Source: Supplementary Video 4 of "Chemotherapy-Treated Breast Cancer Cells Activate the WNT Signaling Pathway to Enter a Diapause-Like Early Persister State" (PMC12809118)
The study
The authors treat triple-negative breast cancer cell lines, organoids and mouse xenografts with chemotherapy (docetaxel or carboplatin) and test what WNT signaling does in the cells that survive the drug.

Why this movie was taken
It belongs to a live-imaging set that follows single cells untreated or under chemotherapy. The cells are human MDA-MB-231 carrying a stable WNT transcriptional reporter (TOP-GFP, 7xTcf-eGFP), here treated with docetaxel, which stabilizes microtubules. Green is reporter GFP (brighter means more WNT transcriptional activity); grey is the transmitted-light view of all cells. Single field, 1.75 x 1.29 mm; scale bar 400 µm. The printed clock runs from 0 to 2 days in the frames seen; the paper's tracking used one time point every 2 h for 60 h. The file has many repeated frames, so playback may pause. Another video in the set shows the same treatment.

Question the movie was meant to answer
How does the WNT reporter signal of individual cells behave over time in docetaxel, and how does a cell's later signal relate to its signal at the start?

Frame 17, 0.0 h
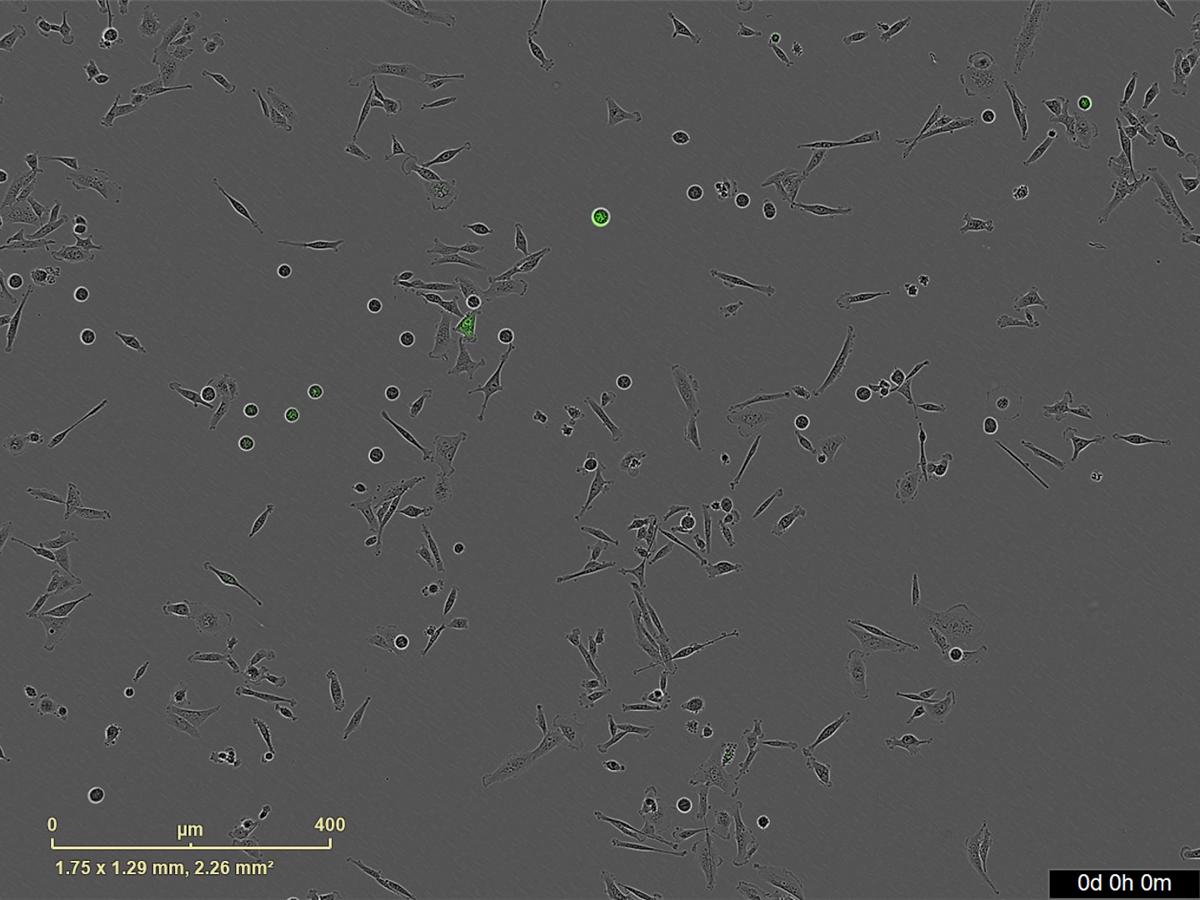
MDA-MB-231 cells are mesenchymal-like, triple-negative breast cancer cells that crawl singly or in loose groups, and most here are attached spindles or flattened polygons at low density, with room to migrate and divide. In WNT signaling, β-catenin escapes destruction, enters the nucleus and joins TCF/LEF factors on DNA; the seven TCF sites of the reporter turn that activity into eGFP. Because eGFP typically persists for many hours, brightness integrates recent transcription and would fall slowly after signaling stops. Docetaxel stabilizes microtubules, so a cell entering mitosis cannot build a working spindle; such cells usually arrest rounded, then die or slip out undivided, often multinucleated. The movie asks whether WNT-low cells switch the reporter on under this stress, or whether the survivors' signal reflects cells that were already high.

At the start, reporter activity is rare and uneven: fewer than ten cells among a few hundred show clear GFP, including one strong rounded cell, one spread cell within a cluster and several dim rounded cells close together, possibly sisters. Many other cells are round yet GFP-negative, so rounding alone does not produce signal, although it concentrates GFP optically. These round cells could be mitotic, drug-arrested or poorly attached; one frame cannot distinguish them.

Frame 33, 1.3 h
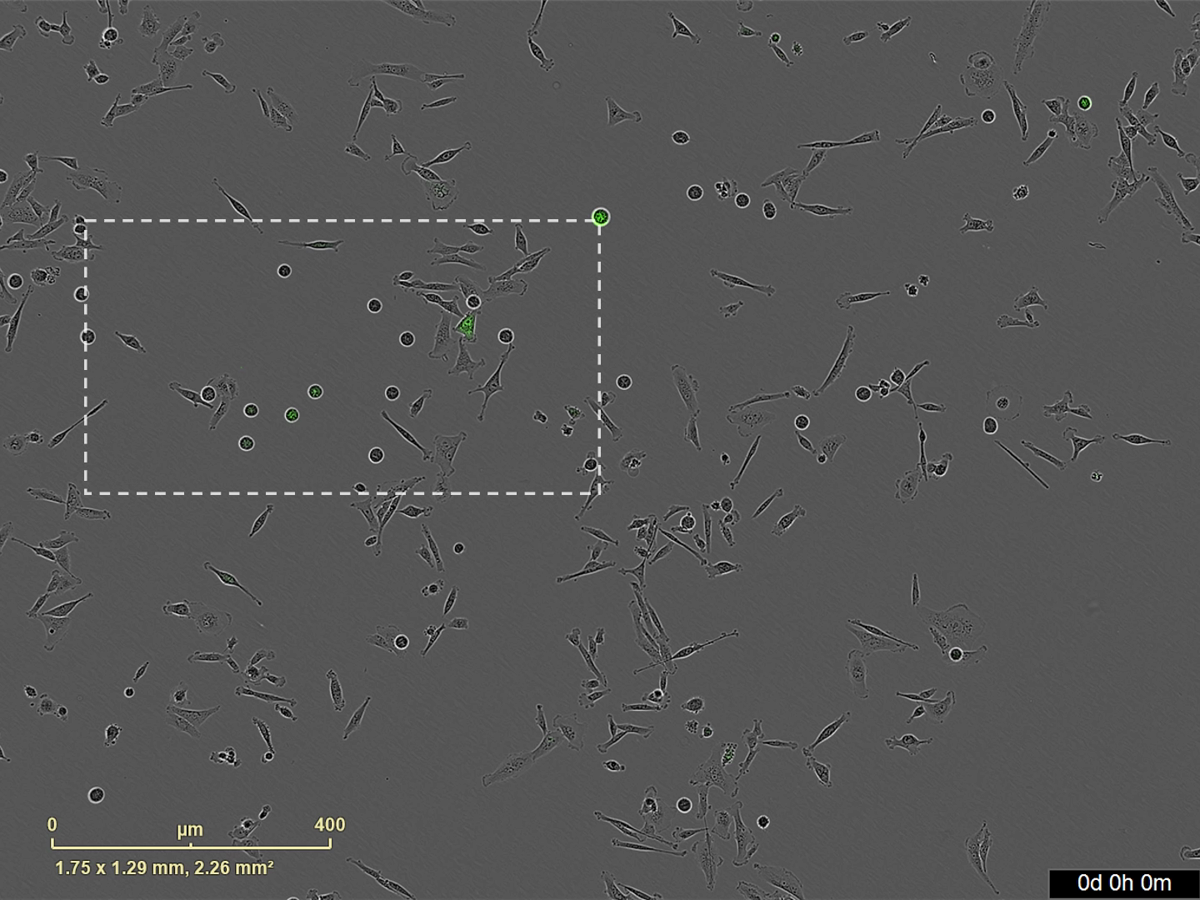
The cells have not moved on biologically: the clock still reads 0 h, and every cell keeps its position, shape and GFP level, so this is the starting time point held on screen and says nothing yet about the response to docetaxel. The authors' outline marks a neighbourhood, presumably one they will follow, holding the strongly reporting spread cell in its cluster, the four dimly GFP-positive round cells and many reporter-low neighbours. Cells with different starting WNT activity thus share the same medium and drug, a useful internal comparison.

Reporter activity also looks more graded than on or off. A few attached spindle cells, one inside the outline and one below it, carry faint GFP along their bodies, so weak signal is not confined to round cells. Such cells may have low or recently declining TCF activity; because a thin, spread cell dilutes its GFP optically, they could be closer to the dim round cells than they appear.

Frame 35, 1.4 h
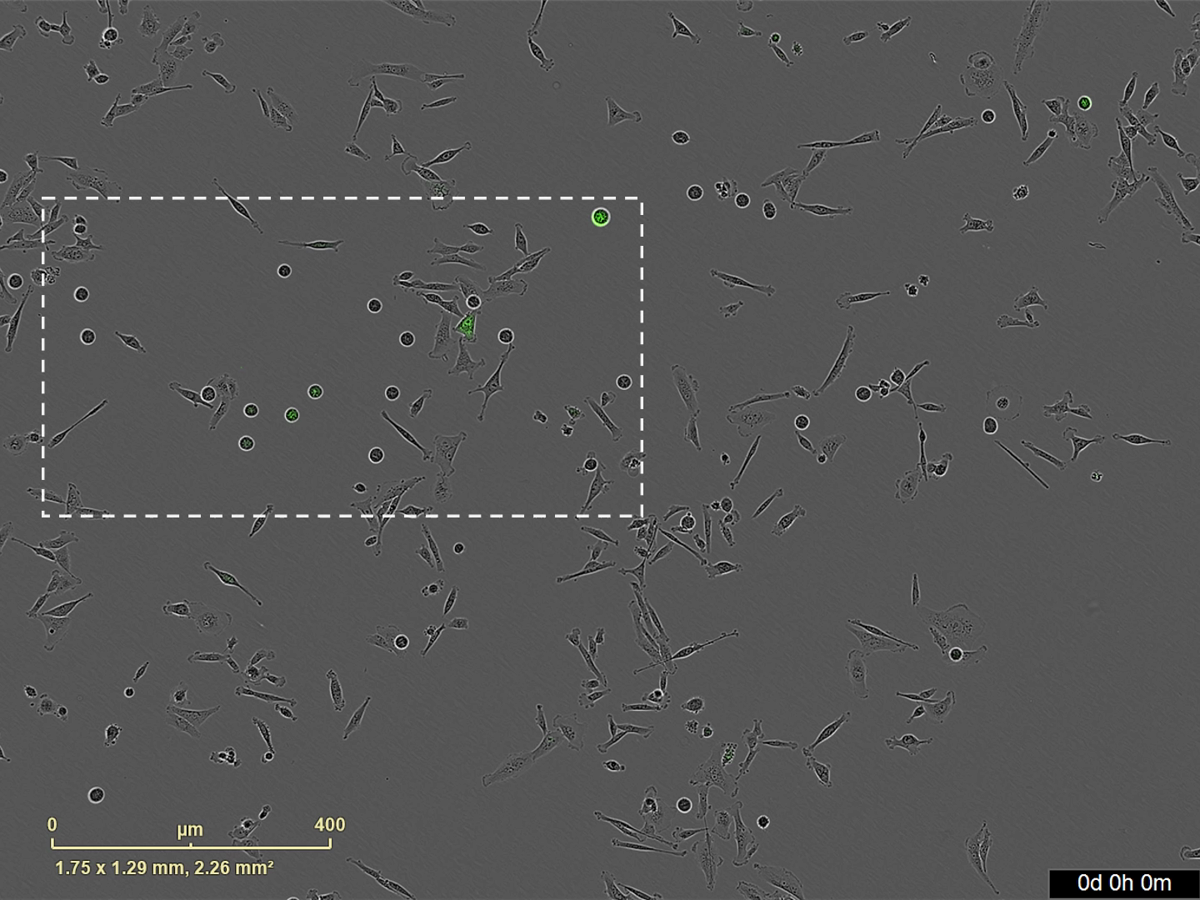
The cells are still at the starting time point: the clock reads 0 h, and no cell has moved, divided, died or changed its reporter level, so this interval carries no information about docetaxel. The only change is the authors' outline, which is still widening and now also takes in the strongly reporting rounded cell, so its earlier edge was not a fixed choice of neighbourhood.

The held frame does help separate the round cells. Most, including the four dim GFP-positive ones, have smooth, intact outlines, as mitotic or loosely attached cells would. A few others, all without clear GFP, are lobed or broken into clusters, which suggests blebbing and dying cells. Some death was therefore probably under way at the start, and later losses should be judged against that baseline. If the clock starts near drug addition, docetaxel has had little time to build up mitotic arrest.

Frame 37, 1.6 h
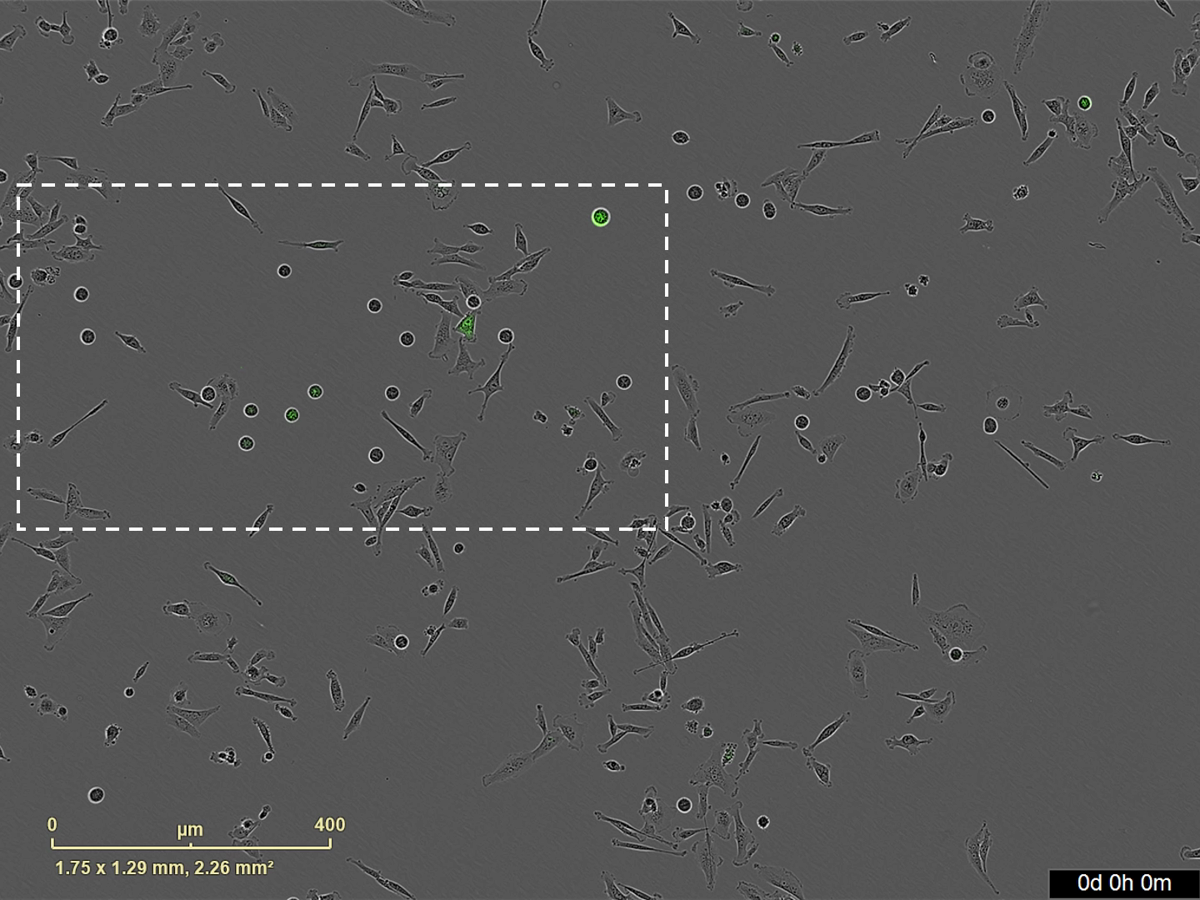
The cells are still at the clock's 0 h: none has moved, rounded up, divided, died or changed its reporter GFP, and only the authors' outline has widened. This interval therefore says nothing about docetaxel or about whether WNT activity is stable.

The held view does refine the starting state. The four neighbouring GFP-positive round cells are not equally bright; one is clearly stronger and another barely above its reporter-negative neighbours. Sister cells share out their mother's GFP at division and usually start out similar, so these differences neither prove nor exclude common descent: the cells could be relatives whose TCF-driven transcription has since diverged, or unrelated cells that settled together. Their GFP also looks patchy, whereas free eGFP normally fills the cytoplasm and nucleus; weak signal and image processing could cause that, so the pattern should not be read as protein localization.

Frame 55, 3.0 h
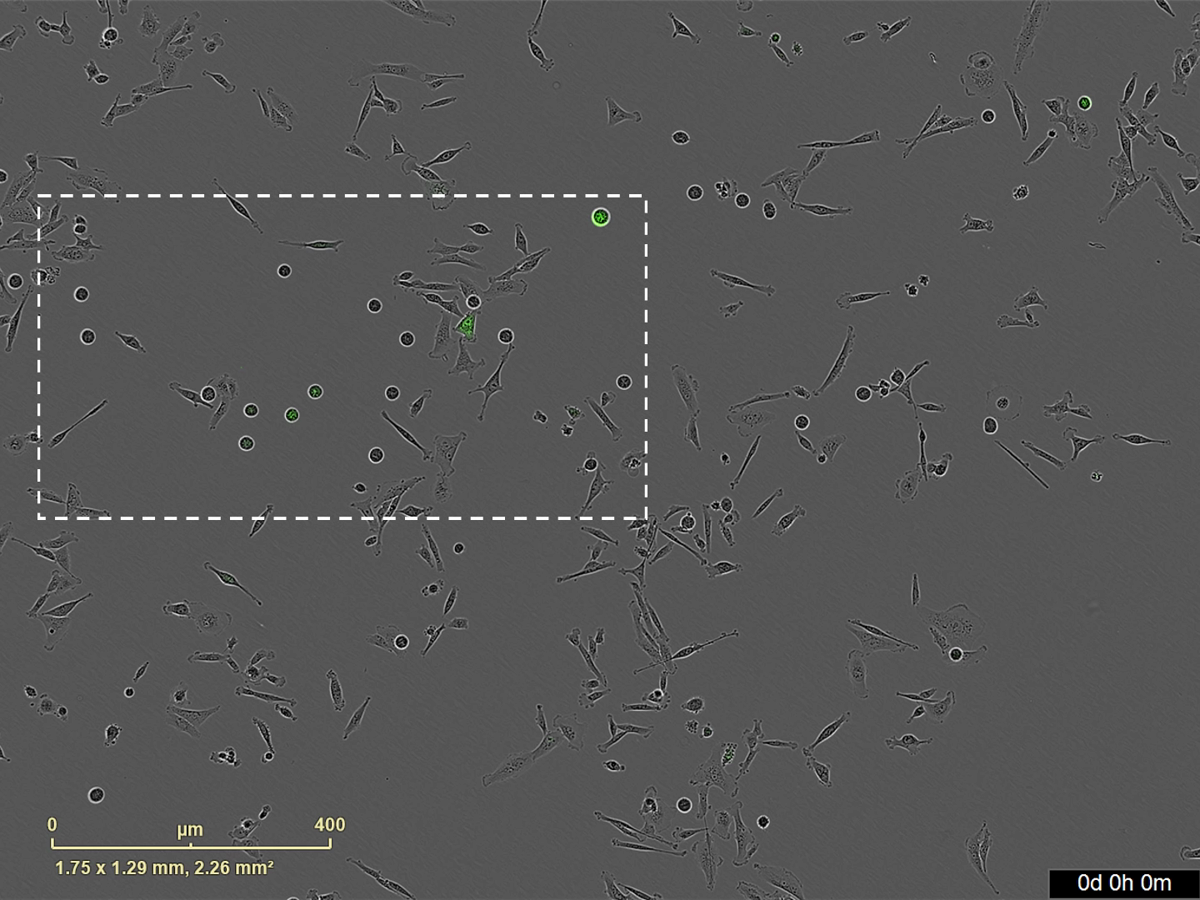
The cells are still at the starting time point: the clock reads 0 h, and no cell has moved, divided, died or changed its reporter GFP. This interval adds nothing about the response to docetaxel, and the unchanged GFP is not evidence that WNT activity is stable. The authors' outline has now shrunk slightly, so the earlier "widening" was just a pulsing highlight. It still encloses the strongly reporting rounded cell, the GFP-positive spread cell in its cluster and the four weaker round cells.

Those cells, together with their reporter-negative neighbours, give the movie a range of starting WNT activity. If docetaxel induces TCF-driven transcription, initially dark cells should gain GFP over many hours. If signal mainly persists in cells that began high, the bright cells should stay bright while dark ones stay dark. Rounding or re-spreading alone could also change apparent brightness, so shape must be followed alongside GFP.

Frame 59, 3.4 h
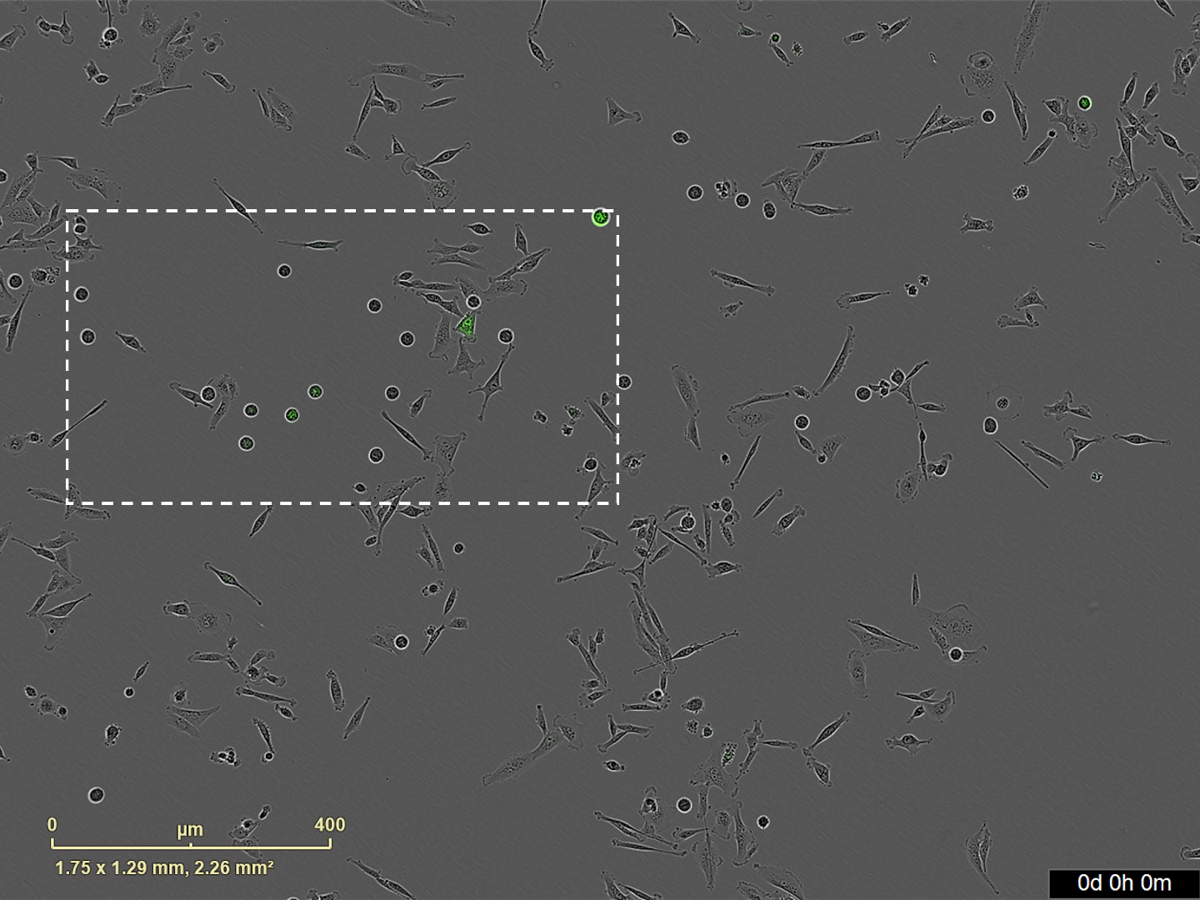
The cells are still held at the starting time point: the clock reads 0 h, and no cell has moved, divided, died or changed its reporter GFP. Only the authors' outline has tightened, so there is still no response to docetaxel to read and no evidence on how stable WNT activity is.

The starting population does raise one question. Smooth round cells number a few dozen among a few hundred, roughly a tenth. In cycling cultures mitosis usually takes about an hour of a cycle lasting a day or more, so only a few percent should be rounded for division. Either docetaxel was already holding some cells in mitosis, or, probably, many are loosely attached or recently plated. Later frames can separate these: loosely attached cells should flatten and crawl, whereas arrested cells should stay round for many hours, then die or re-spread without dividing.

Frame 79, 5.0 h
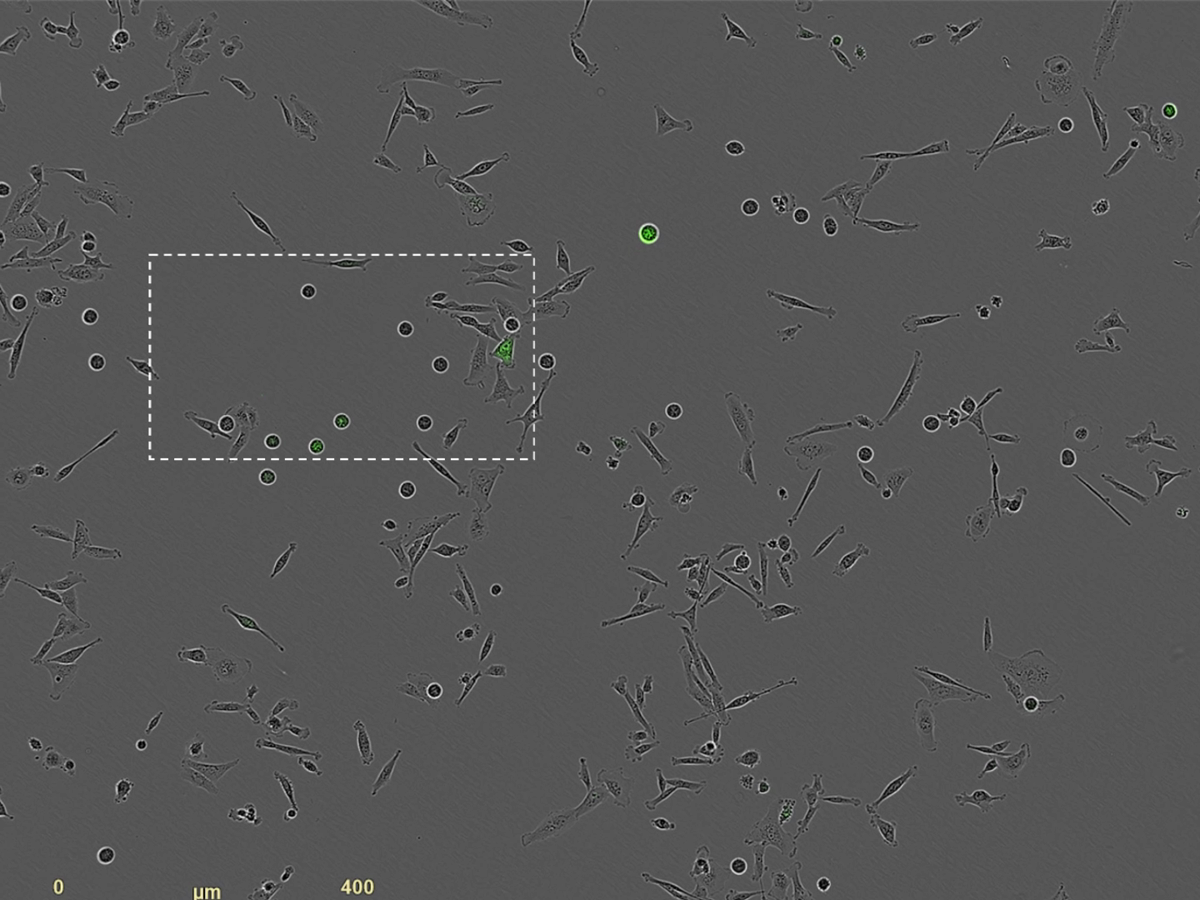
The cells are still at the starting time point. Their spacing grows in every direction by the same proportion as the scale bar, so they are being magnified, not migrating or spreading. No cell divides or changes shape, and the clock read 0 h until it slid out of view, so docetaxel's effect still cannot be judged. The outline is not just a pulsing highlight, as I said earlier, but probably marks the region being enlarged.

That region now leaves out the strongly reporting round cell. It keeps the GFP-positive spread cell, three of the four weaker round cells and many reporter-negative cells, so high, low and undetectable TCF activity can still be compared.

A few lobed or fragmented cells now show faint signal as the view enlarges. With no biological time passing, this is not WNT activation; image re-encoding probably reveals weak GFP or the autofluorescence common in dying cells. Faint signal in fragmented cells is therefore poor evidence of reporter activity.

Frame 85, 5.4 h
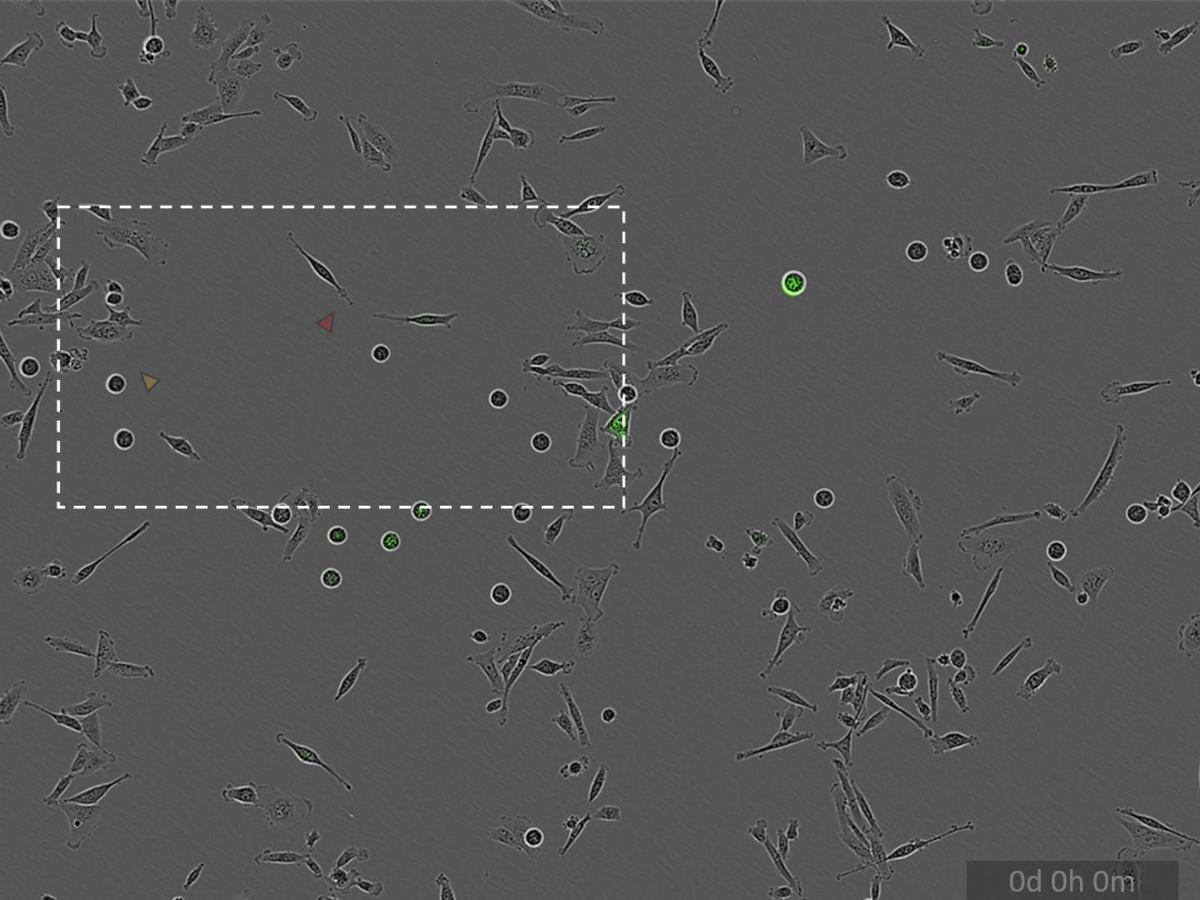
The cells are still at the starting time point: the clock is back in view at 0 h, and magnification alone accounts for their changing spacing. None has crawled, rounded, divided or died, so docetaxel's effect remains unread.

Two arrowheads are fading in, probably to mark cells the authors will follow. One lies beside an attached spindle cell, the other beside a smooth round cell; neither shows clear GFP, so both seem to start with low TCF-driven transcription. If they brighten later, that would favour induction under the drug; if they stay dark, it would favour persistence of the starting state. The spindle cell is probably in interphase and should meet docetaxel's block only on entering mitosis, whereas the round cell may already be mitotic or just loosely attached.

My earlier reading of the region now needs correcting: it has shifted onto mostly reporter-low cells, with the GFP-positive spread cell at its edge and the four weaker round cells at or beyond its border.

